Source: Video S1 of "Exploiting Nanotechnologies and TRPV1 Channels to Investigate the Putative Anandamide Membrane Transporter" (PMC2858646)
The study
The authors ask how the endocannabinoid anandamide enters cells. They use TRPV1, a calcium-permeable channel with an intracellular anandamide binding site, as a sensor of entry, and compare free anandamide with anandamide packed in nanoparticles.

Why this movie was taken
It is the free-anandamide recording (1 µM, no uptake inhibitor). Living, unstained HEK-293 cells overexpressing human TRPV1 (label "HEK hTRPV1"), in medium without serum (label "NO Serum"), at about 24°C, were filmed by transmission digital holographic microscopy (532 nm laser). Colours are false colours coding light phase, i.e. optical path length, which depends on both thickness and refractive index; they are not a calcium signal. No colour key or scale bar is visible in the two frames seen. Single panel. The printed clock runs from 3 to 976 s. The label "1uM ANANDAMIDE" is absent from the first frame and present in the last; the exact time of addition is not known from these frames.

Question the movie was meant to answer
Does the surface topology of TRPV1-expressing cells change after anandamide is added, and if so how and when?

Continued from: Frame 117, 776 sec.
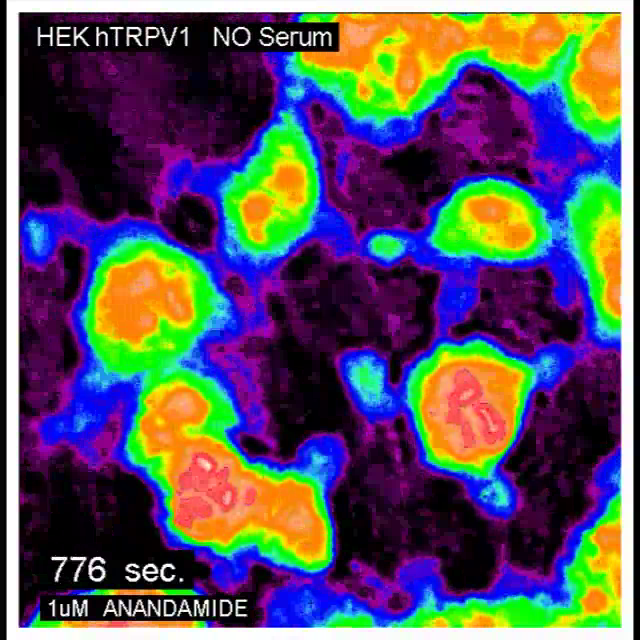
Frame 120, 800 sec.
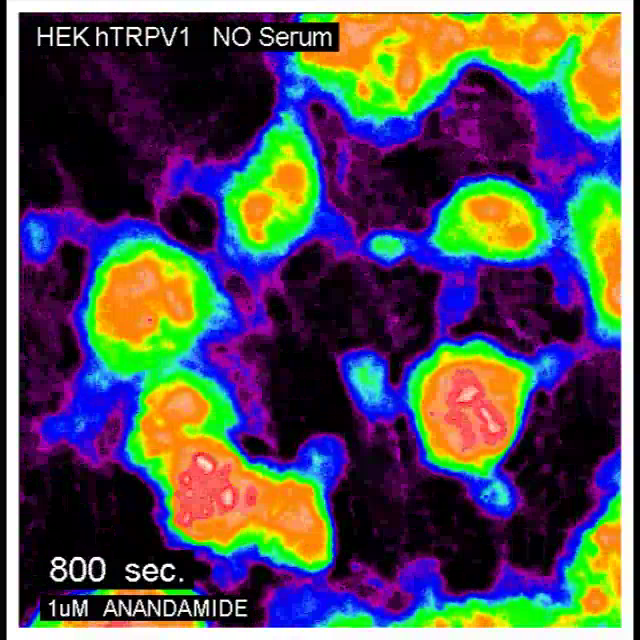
The cells hold their partly relaxed, tethered shape over these 24 seconds, while the densest parts of a few cell bodies become slightly more pronounced. Outlines, processes and swellings all stay in place, so cortex and adhesions still seem close to balance.

In the isolated cell, the elongated ridges gain optical path along their crests, and the thick part of the chain beyond the round cell's contact shows more distinct small peaks. Cell-free substrate loses optical path over the same interval, so a uniform reference shift would have dimmed these crests. This supports the regrouping of material noted at 776 s: organelles or dense cytoplasm are probably still collecting near the nucleus, or the cell top is rising slightly there. The gain is small, however, and noise near a step in the false-colour scale could contribute.

The elongated cell's two thick patches persist without clear further growth, so this rearrangement is not synchronised between cells. It does not reveal whether TRPV1 is still conducting.

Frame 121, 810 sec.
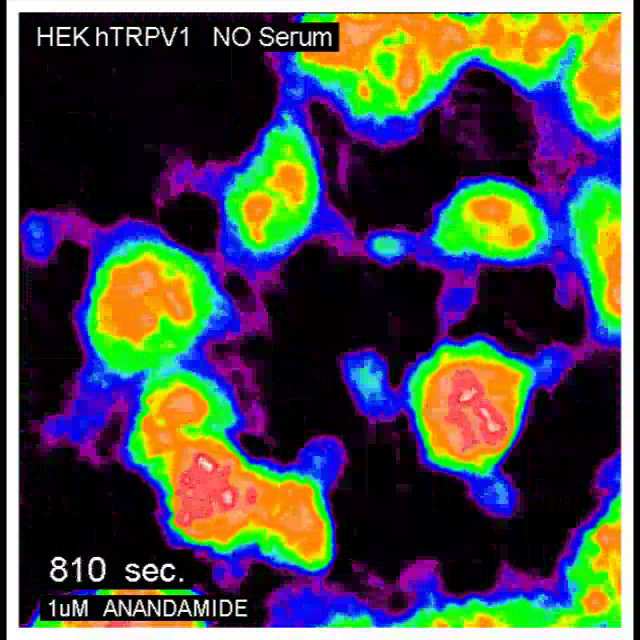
The cells keep their partly relaxed, tethered shape over these ten seconds, with no body contracting, spreading, blebbing or detaching. Thin strands, the round cell's low margin and the swellings look weaker, but cell-free substrate loses optical path at the same time. This is therefore mainly a drop in the phase reference, not retraction or water loss, and the narrowed bridge to the older swelling should not be read as cytoplasm draining from it.

Inside the cells, the isolated cell's ridges, the elongated cell's two patches and the round cell's horseshoe ridge survive the drop. The dense peaks in the chain dim a little but cover more area than they did at 653 s under a similar reference. The dense material, probably organelles around the nucleus, therefore stays where it had gathered, and the gain since then is real in both the isolated cell and the chain.

Cortical tension and adhesion still seem balanced; this stability does not show whether TRPV1 is conducting.

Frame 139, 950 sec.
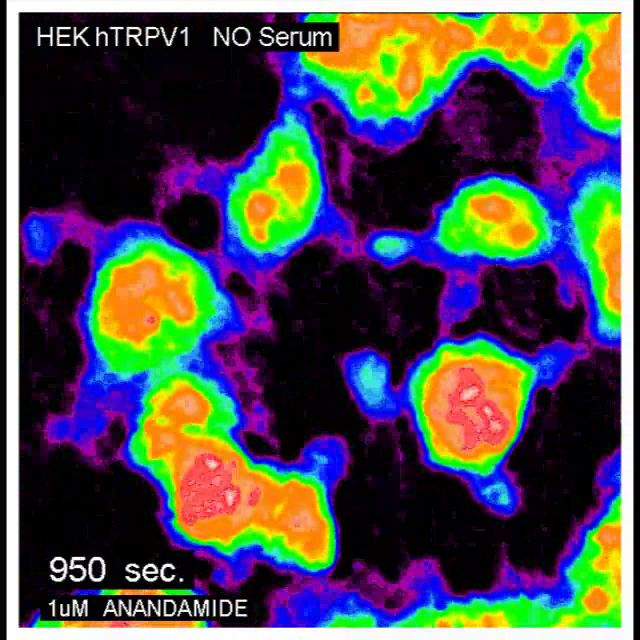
The large neighbour beyond the elongated cell and the cell beside it now thin or separate at their contact, while the other cells keep their partly relaxed, tethered outlines to about 15 minutes after the probable addition. The cleft between the two starts to deepen at about 848-876 s and by 950 s has dropped from the optical path of a cell margin to that of a very thin sheet. The cell-free substrate is no lower than before, so the phase reference cannot explain it. Their margins are probably pulling apart or thinning locally, as if cortical tension still acts at that contact; thin membrane may still bridge it.

In the isolated cell and the thick part of the chain, scattered crests merge into broader dense patches, but the area of the densest material changes by only a few per cent. This looks like organelles or dense cytoplasm rearranging near the nucleus, with little further accumulation. Thin strands and swellings look fuller than at 810 s, mainly because the reference rises by about 930 s and only partly falls back.

No body blebs or detaches, and the swellings remain, so recovery is incomplete; whether TRPV1 still conducts remains unknown.

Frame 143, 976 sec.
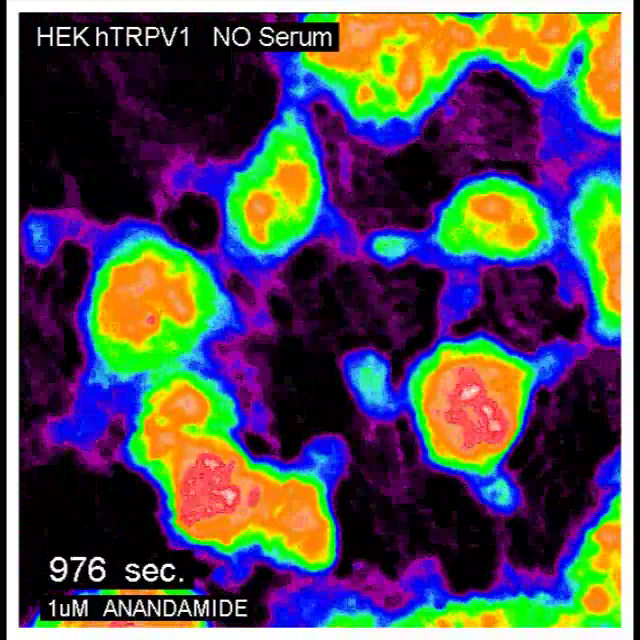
The cells end the recording in the partly relaxed, tethered state, with no new contraction, spreading, blebbing or detachment over these 26 seconds. Thin strands and low margins look fuller, but cell-free substrate gains optical path from about 963 s, so this is mainly a phase-reference rise.

The dense patches in the isolated cell and the chain persist with almost no growth, and their edges even look slightly more ragged despite the higher reference. The regrouping of organelles or dense cytoplasm has therefore probably paused. The cleft between the large neighbour and the cell beside it also remains.

Over the whole movie, one process began to bead by 46 s, beading became general from about 100 s, and bodies pulled in until about 150-240 s. The bodies then re-expanded slowly: the isolated cell, which had lost about a fifth of its area, ends near the area it had at 30 s, but it does not regain its original corners and its beaded processes remain. That delay fits anandamide opening TRPV1, with calcium then acting on the cortex, but this recording alone cannot prove either step.

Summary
TRPV1 is a cation channel that anandamide is generally held to open from the intracellular side, so a response should require the lipid to enter the cell, although later work questions this (PMC4265754). Calcium entering through the channel could then activate actomyosin and weaken the cortex.

The cells were stable from 3 to 16 s. Reconstruction failed at 20 s, and the anandamide label was present by 30 s. One process gathered a swelling by 46 s; other outlines held until about 96 s. Beading became general from about 100 s, and by 163 s several bodies had pulled in, the isolated cell by about a fifth of its area, and carried tethered swellings. By 243 s retraction had slowed and optical path had risen in some cell centres, probably as cytoplasm or organelles moved inward. From about 308 s some cells spread thin margins again. The bodies slowly regained area, largely by 540 s, and one cell beyond the chain's far end spread a thin sheet. A late bead formed at about 560-606 s, dense material gathered inside some cells until about 800 s, and a cleft between two neighbours deepened at 848-950 s. No cell in view detached by 976 s. TRPV1 desensitisation or ion pumping could explain the recovery.

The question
The movie partly answers it. Surface topology does change after anandamide: the frames at 3 and 30 s show similar cells, whereas 163 and 243 s show retracted bodies, irregular margins and beaded processes. The first swelling is seen at 46 s, the general change starts at about 100 s, roughly 70-85 s after the probable addition, and retraction is largely complete by 150-240 s. Bodies later return to about their area at 30 s, but swellings persist at 976 s and the original corners do not return.

The exact addition time is unknown, and phase-reference shifts make small thickness changes unreliable. The paper's companion movies support a link to entry: a single cell given anandamide in nanoparticles put out protrusions from about 38 s, whereas two single cells with the uptake inhibitor OMDM-1 stayed smooth longer, one until about 240 s and the other to at least 493 s (a printed card says no events to 1400 s). These are one cell each, and the printed label of the free-anandamide inhibitor movie says "Nano ANANDAMIDE", against its caption. Without a vehicle, a TRPV1-free or a blocked-channel control, this movie cannot show that anandamide entry through a transporter, or TRPV1 itself, caused the change.

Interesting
1. Processes bead but keep their tethers; one beads by 46 s, well before the rest, and another only at about 560-606 s. Local cortical or microtubule failure could pool cytoplasm there. I am confident of the beading but unsure of the cause, since one process carried a swelling at 3 s. Image actin and microtubules, with myosin inhibition and osmotic controls.

2. Cell bodies recover while their processes do not. The isolated cell regains nearly all its area by 540 s and ends with denser central material than at 163 s, yet some of its edges stay pulled in while the opposite edge extends beyond its first position. Cortical relaxation with some adhesions lost for good could explain this. I am fairly confident of the area, less so of the added density, because the false-colour scale is uncalibrated. Combine calcium imaging with tagged TRPV1 and an adhesion marker, then wash out anandamide or add capsazepine.

3. The large neighbour gains low-path patches inside its thick centre from about 300 s, still present at 976 s. They could be watery vacuoles, swollen organelles or gaps between displaced organelles. The patches are clear; their identity is a guess. Use ER, lysosome and mitochondrial markers with fluid-phase dextran, plus confocal height measurements.

